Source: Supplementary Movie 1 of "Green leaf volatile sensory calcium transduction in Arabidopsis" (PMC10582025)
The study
The authors expose intact Arabidopsis plants to volatile organic compounds from damaged plants, or to single chemicals, and image cytosolic calcium in living plants in real time.

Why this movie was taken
It tests volatiles from leaves being eaten by an insect. The receiver is a whole, intact Arabidopsis plant (Col-0, about 2 weeks old) expressing the calcium sensor GCaMP3 (green, brighter when cytosolic calcium rises), filmed with a wide-field fluorescence microscope. The source, a bottle holding cut leaves of Arabidopsis accession No-0 and common cutworm larvae (Spodoptera litura), is connected by tubing, and air is pumped through it toward the receiver at about 200 mL/min. Beforehand, the receiver had 10 min of airflow from an empty bottle. Single panel; the printed clock runs from 0 to 1699 s over 341 frames, about 5 s apart. No scale bar is visible in the first and last frames. The exact moment of the valve switch relative to the clock, and the position of the tube tip, are not marked in these two frames.

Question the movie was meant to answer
Does calcium change in the receiver plant during exposure to this air, and if so, when and where?

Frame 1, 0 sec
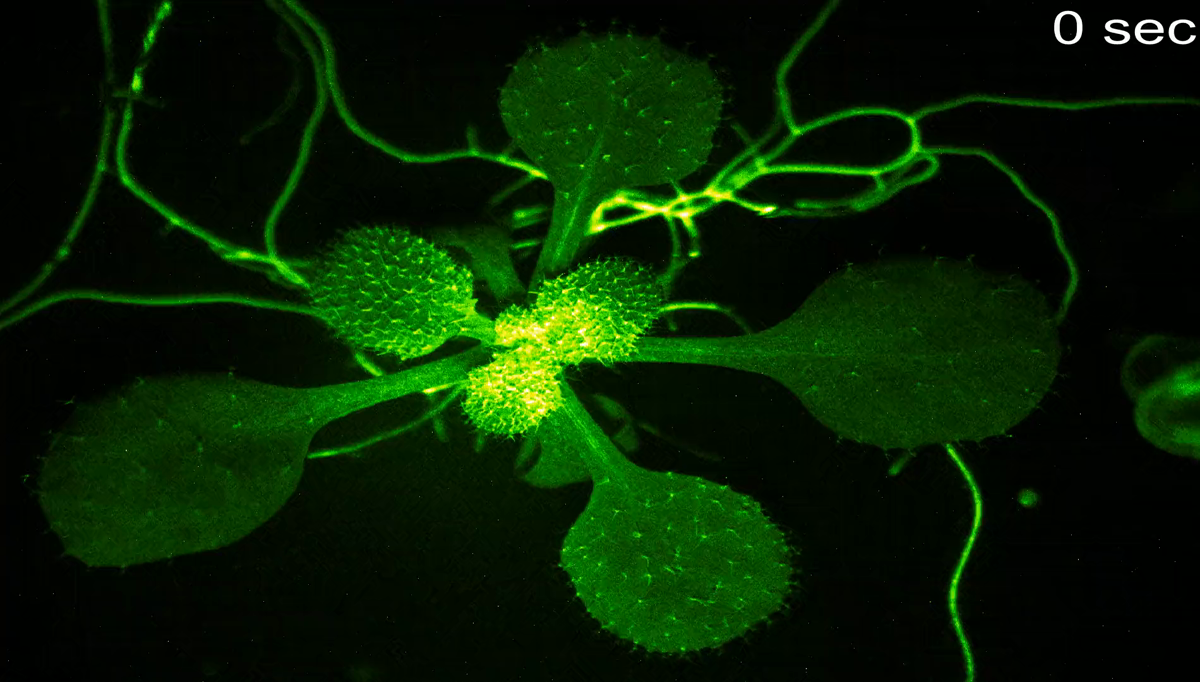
The receiver is an intact Arabidopsis rosette, its cells presumably holding cytosolic calcium low by pumping it into the vacuole, ER and cell wall space. Opening of calcium channels would flood the cytosol, and GCaMP3, a calmodulin-GFP fusion, would brighten. The experiment asks whether air from chewed leaves is enough to do that without touch. Chewing breaks cells and releases green leaf volatiles, C6 compounds made from membrane lipids. Col-0 lacks a working hydroperoxide lyase for making them (PMC13323021), which probably explains the choice of No-0 as the source. Volatiles could enter the receiver through stomata or across the cuticle.

The expanded leaf blades are dim and even, with no bright patch or advancing front. The youngest leaves around the shoot apex, their crowded trichomes and several roots are much brighter. Small, cytoplasm-rich cells, overlapping tissue and stronger sensor expression could explain this, but so could calcium that is already raised, since a single-wavelength sensor cannot separate these; each organ must be judged against its own baseline. Any touch response to airflow should have faded during the empty-bottle period, but one frame cannot show that the plant is at rest or that the baseline is steady.

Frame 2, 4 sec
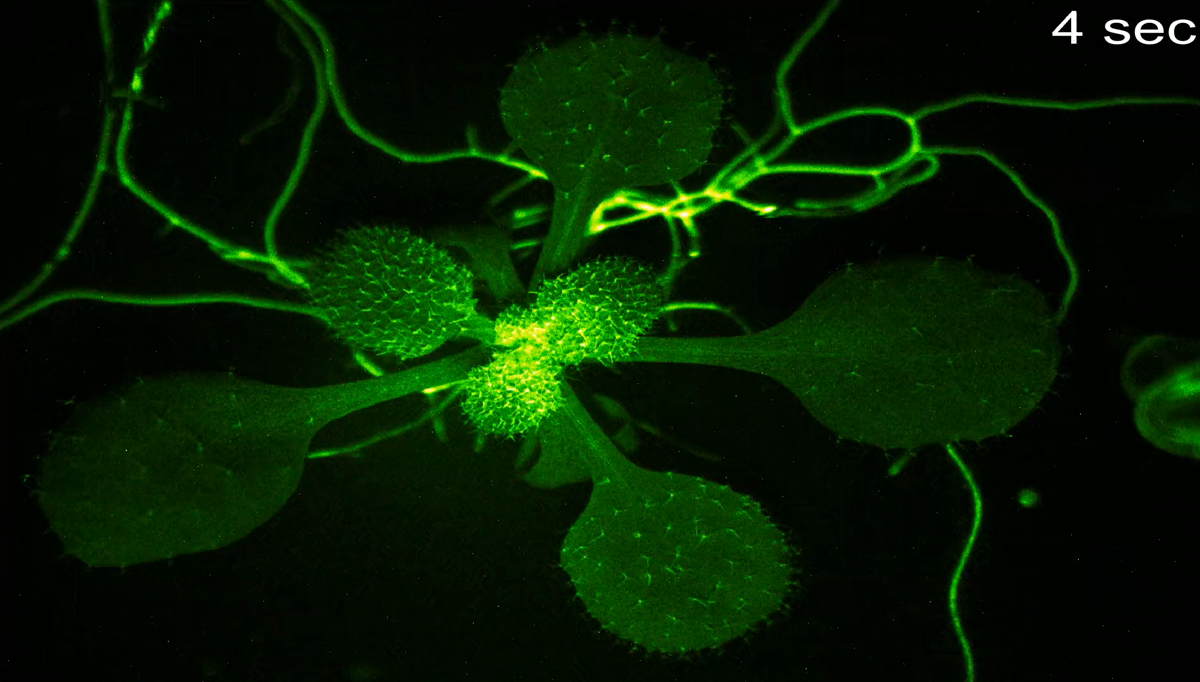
The receiver shows no calcium response to the chewed-leaf air yet. The signal falls instead: the mature blades, petioles and young leaves around the apex all dim together within about 4 s, the young leaf bases by about a third. Most roots stay as bright, but a root beside one of the expanded leaves also loses about a third. No leaf brightens, and no front spreads along veins or from a leaf edge, as a calcium wave would.

The unchanged roots argue against simple lamp dimming, which should darken everything. Chlorophyll fluorescence leaking into the sensor channel could decay over seconds after the excitation light comes on, but it would not readily explain the root, which has little chlorophyll. Recovery of cytosolic calcium, with pumps clearing a rise that was already present, fits both shoot and root, perhaps after a disturbance or light change just before filming. One step cannot prove it. The first frame is therefore a doubtful baseline, and later rises in the leaves are better judged against this dimmer state if it holds.

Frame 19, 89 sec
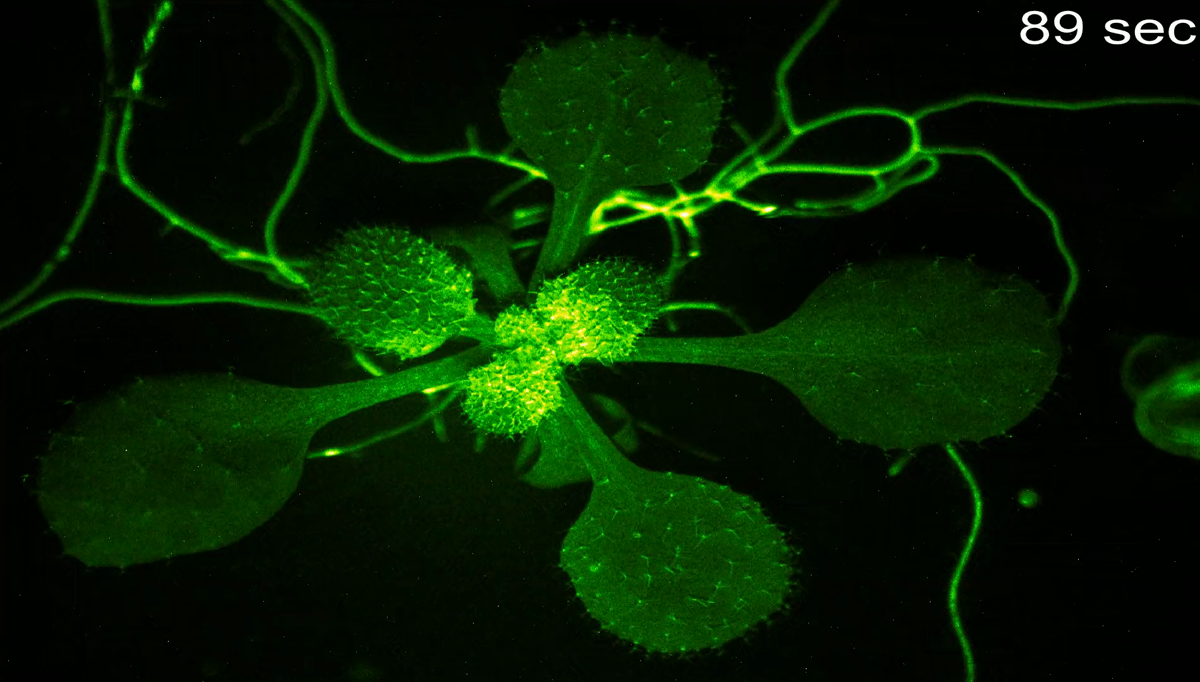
Cytosolic calcium is probably rising through the whole shoot, most strongly in the youngest leaves. The fading ends at about 25-45 s; from about 49-64 s the young leaves beside the apex brighten, mainly in their basal halves, which stand roughly 75% above their low by 89 s in the strongest leaf. The base-facing margin of the next older leaf brightens as much. The expanded blades and petioles rise too, evenly and by only about 10-25%, and the root that had dimmed recovers by about a third. A spot just behind the end of a root under a petiole lights up from about 64 s. No front travels out through the petioles.

An early drop and rise shared by leaves and one root, while other roots hold steady, points to calcium more than to chlorophyll or lamp. The small central leaves stay dimmer than at 4 s while their neighbours' bases light up, so the second rise has its own pattern. Leaf bases hold the least mature, still growing cells, which may be more responsive. Arriving volatiles could start such a shoot-wide rise, but blue light alone can raise cytosolic calcium through phototropins (PMC4915525), so the start of excitation is a rival cause while the valve time is unmarked.

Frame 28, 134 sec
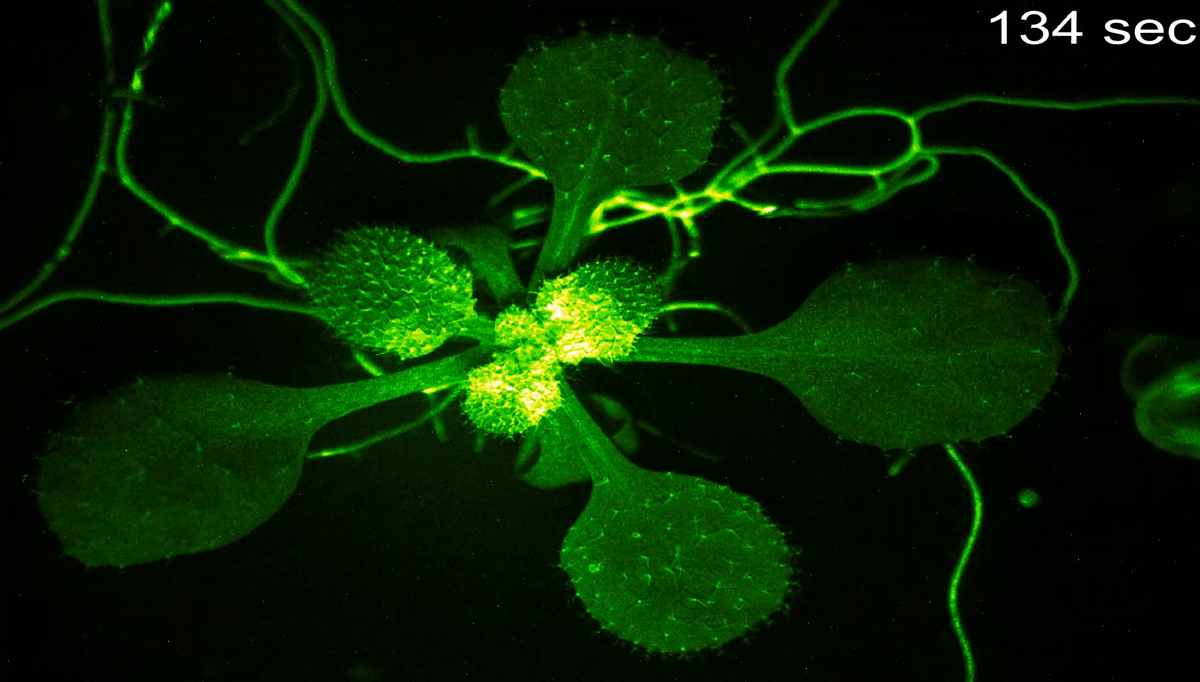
Cytosolic calcium probably keeps climbing across the shoot, fastest in the basal cells of the youngest leaves. GCaMP3 there reaches about twice its low or more, and the boundary with the dimmer tip half of one young leaf hardly moves, although the tip also gains about 40%. The margin of the next older leaf strengthens into its own patch by 134 s. The expanded blades, with no patches, now stand about 20-40% above their low and their petioles 30-45%; the root beside an expanded leaf gains about 75%. The spot behind the end of the other root peaks by about 90-110 s and then fades, so its peak was local and separately timed.

GCaMP3 reports calcium changes within about a second or so, so a climb lasting tens of seconds suggests sustained entry or cells joining out of step. Known wound waves instead sweep along veins; an even rise in every blade fits a stimulus reaching all leaves at once. Accumulating volatiles could do this, and so could the excitation light. Arabidopsis leaves mature from tip to base, so entry through stomata alone should not favour the bases. Greater sensitivity or a thinner cuticle in immature cells remains possible.

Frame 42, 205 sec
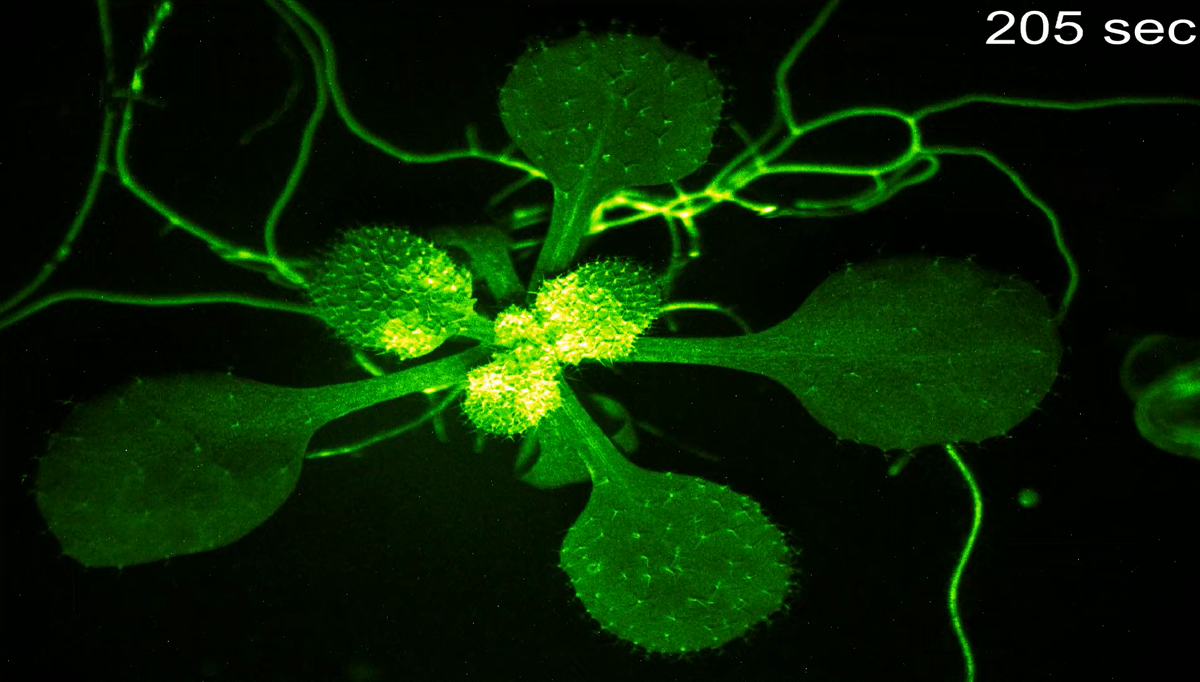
Cytosolic calcium is probably rising throughout the young tissue, with new cells joining rather than one front spreading. The next older leaf gains a second active zone across the midrib from its first patch, faint by about 160-169 s and clear by 205 s, while the tissue between them stays dimmer. GCaMP3 also brightens over more of the youngest leaves, including toward the tip of one, and the smallest central leaves, which lagged at 89 s, now join in.

Paired zones on both sides of the midrib in the basal half argue against a single contact-spread wave or a purely local puff of air. They fit cells of similar maturity reaching a response threshold at different times, perhaps as volatiles build up, though a signal passing unseen through the petiole or veins remains possible.

The expanded blades respond as well, but smoothly: all four are now about 40-60% above their low and still rising, without patches or fronts, and their petioles about 50-75%. Such an even rise is easy to overlook beside the bright young leaves. It suggests that cells over the whole shoot sense something together, while young leaf bases add a stronger response of their own. Without the valve time, the air and the excitation light cannot be told apart as the cause.

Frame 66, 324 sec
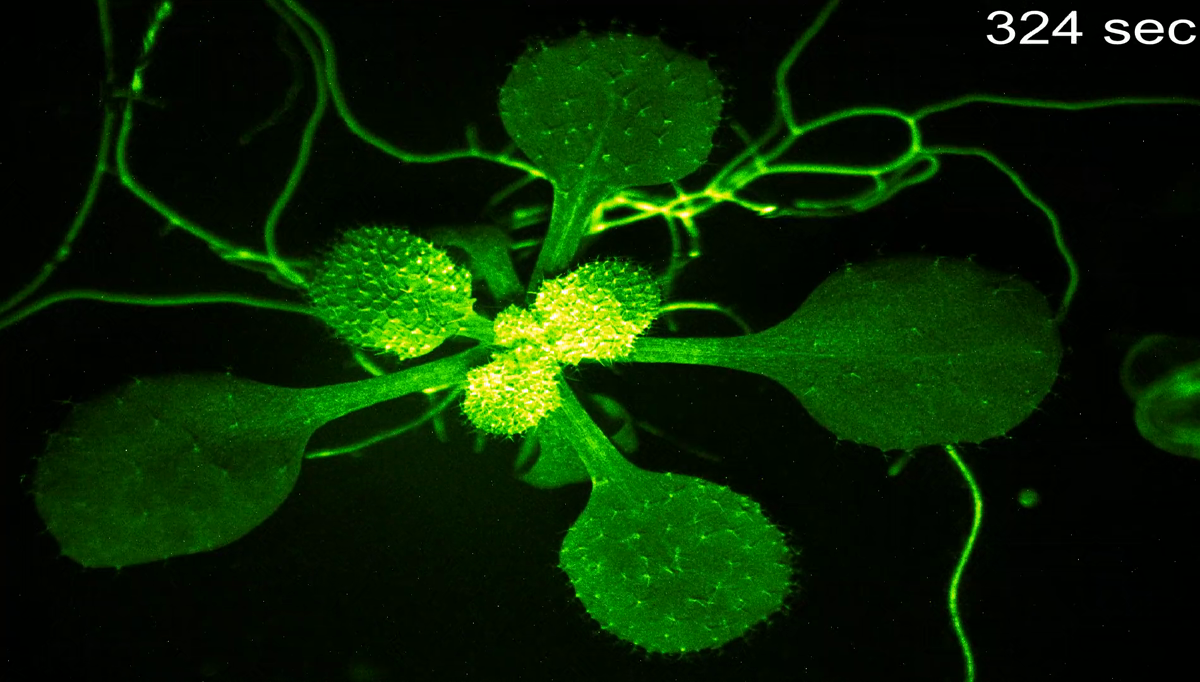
Calcium activity in the next older leaf is probably evening out: the first zone beside its midrib loses its sharp peak and the second stops climbing, while GCaMP3 brightens in the tissue between and beyond them. By about 304-324 s, separate patches have become a mottled signal across much of the basal half. Early responders are probably pumping calcium back out while neighbours join late, which fits either staggered thresholds or slow cell-to-cell spread. The youngest leaves stay bright and become more uniform. The partly lit one keeps its boundary, yet its tip half has now more than doubled from its low, so the tip is responding too, from a dimmer level. Lower sensor content or less cytoplasm at the tip may explain part of the contrast.

The smooth rise in the expanded blades slows, at about 60-80% above their low. From about 270-284 s two petioles speed up instead: that of one expanded leaf, in its middle, and that of one of the two most expanded leaves, close to the apex. Both reach about twice their low by 324 s. This looks like a second, petiole-centred phase on top of the general rise, and it already includes an old leaf.

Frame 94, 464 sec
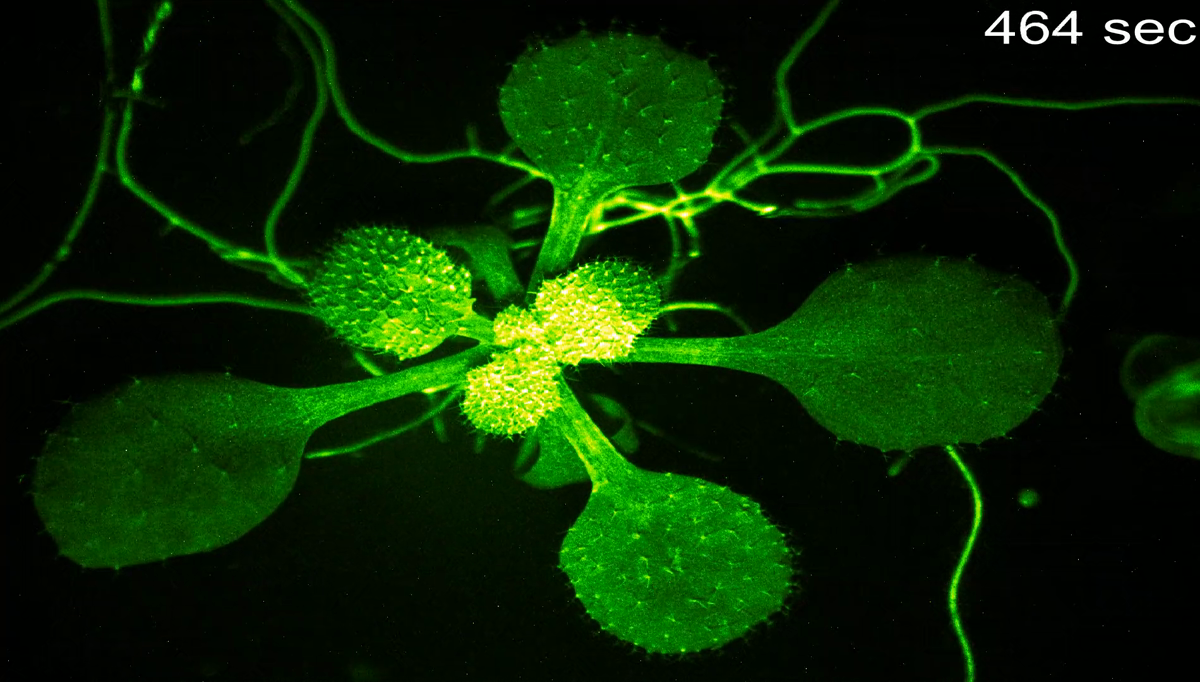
Cytosolic calcium is probably now surging in mature petioles, ahead of any local surge in their blades. The petiole that sped up earlier strengthens clearly: GCaMP3 rises in its middle by about 369 s, then toward the blade junction, and by 464 s its signal is more than three times its low. A second leaf's petiole follows from about 369-414 s, mainly near its blade, and also about triples. Of the two most expanded leaves, one petiole reaches about two and a half times its low, brightest near the apex, and the other rises weakly.

The rise builds over more than a minute, whereas known wound waves cross such distances in seconds. Several leaves responding roughly together fits shared exposure to the air, though a slow signal from the apex is also possible. Petiole cells may simply be more responsive, or their sensor easier to see.

The youngest leaves stay high and the tip-half boundary holds, suggesting sustained calcium entry there. The expanded blades continue only their slow, even rise, to about 65-90% above their low, with no clear patches. The strong response is therefore regional, laid over a weak one in the whole shoot, and its cause is unproven.

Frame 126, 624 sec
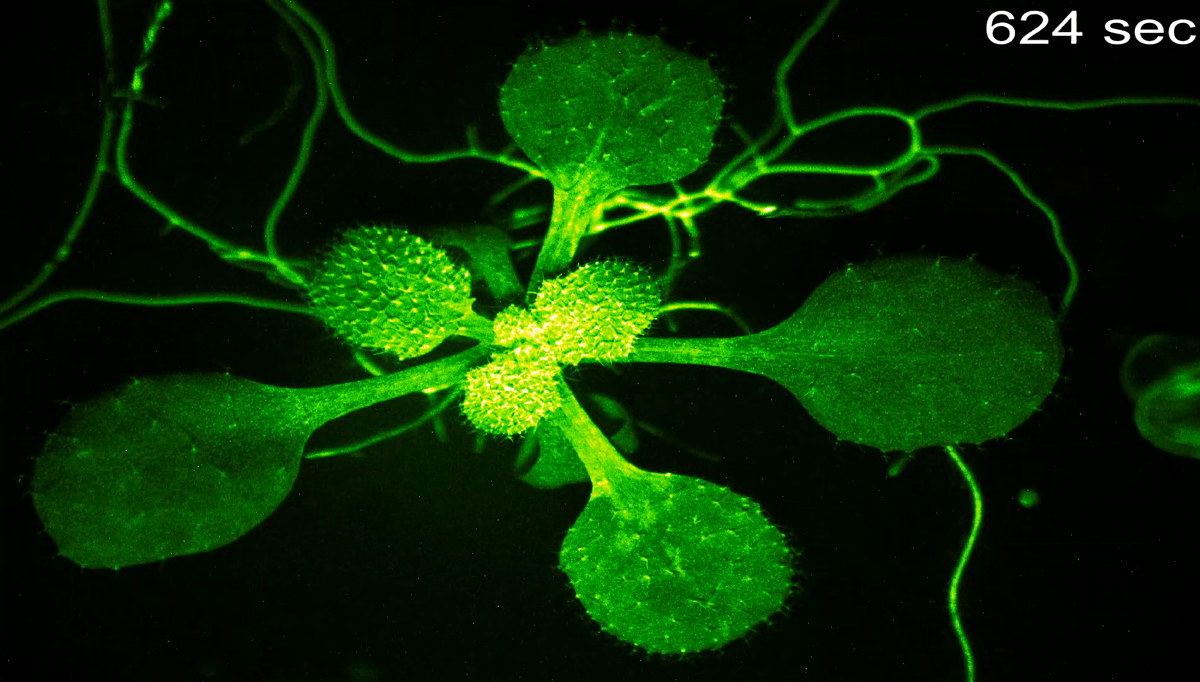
Cytosolic calcium is probably now surging in a mature blade, following its petiole. In the leaf whose petiole responded first, GCaMP3 strengthens at the blade junction by about 519-544 s, then brightens the blade base, and by 574-624 s irregular patches appear further in, toward mid-blade. The second responding petiole climbs steeply from about 569 s, and by 624 s it has risen at least as far, relative to its low, as the first. The two most expanded leaves continue a slow rise, their blades now about twice their low.

This base-to-blade order over more than a minute fits slow spread between cells, or basal cells reaching threshold first as volatiles build up. The separate patches favour local thresholds, perhaps set by uneven volatile entry through stomata, though this magnification cannot resolve guard cells.

The partly lit youngest leaf eases from its peak: its base loses about a fifth of its signal while its tip stays level, and only a narrow zone just beyond the old boundary gains. The boundary therefore blurs mainly because calcium removal is overtaking entry in the base. Its youngest neighbour stays high. The next older leaf's basal patches also fade, after its middle peaks at about 564 s. The spread into mature tissue makes purely developmental activity less likely, but the cause remains unproven.

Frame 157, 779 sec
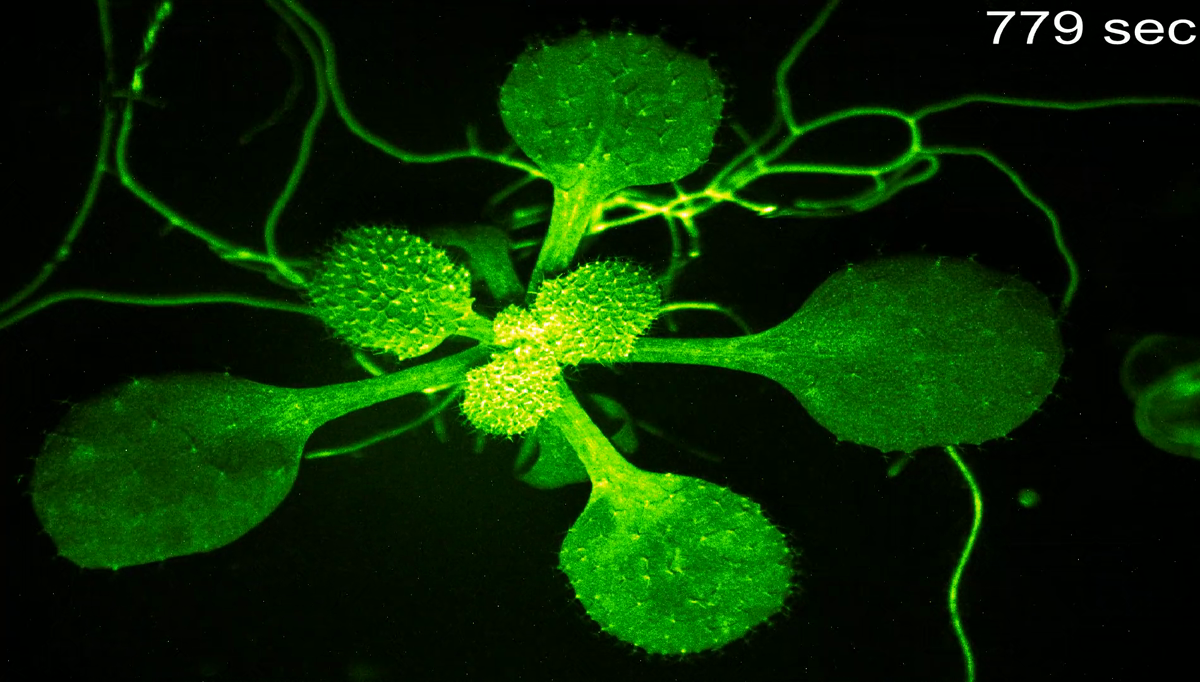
Cytosolic calcium is probably rising through most of the first-responding mature blade. GCaMP3 strengthens at its base by about 674-699 s, and the zone then widens into the basal half. The mid-blade patches of 624 s become less distinct as tissue around them brightens, leaving a mottled, fairly general rise by 779 s. The second responding leaf keeps pace: its petiole peaks at about 674 s, at more than four times its low, and its blade base and blade then brighten. The two most expanded leaves gain too, most at their blade bases, which reach about two and a half times their low.

This repeats the patches-then-filling pattern of the younger leaf, which fits cells reaching threshold at different times or slow local spread, perhaps through calcium-triggered signalling between neighbours. Having mid-blade patches before the filling argues against a single front from the petiole.

The partly lit youngest leaf fades further at its base while its neighbour stays high, so a uniform change in illumination cannot explain both trends. Calcium removal is probably overtaking entry there. Young leaves peaking first and older blades still climbing suggests age-dependent sensitivity or uptake, but the volatile cause remains unproven.

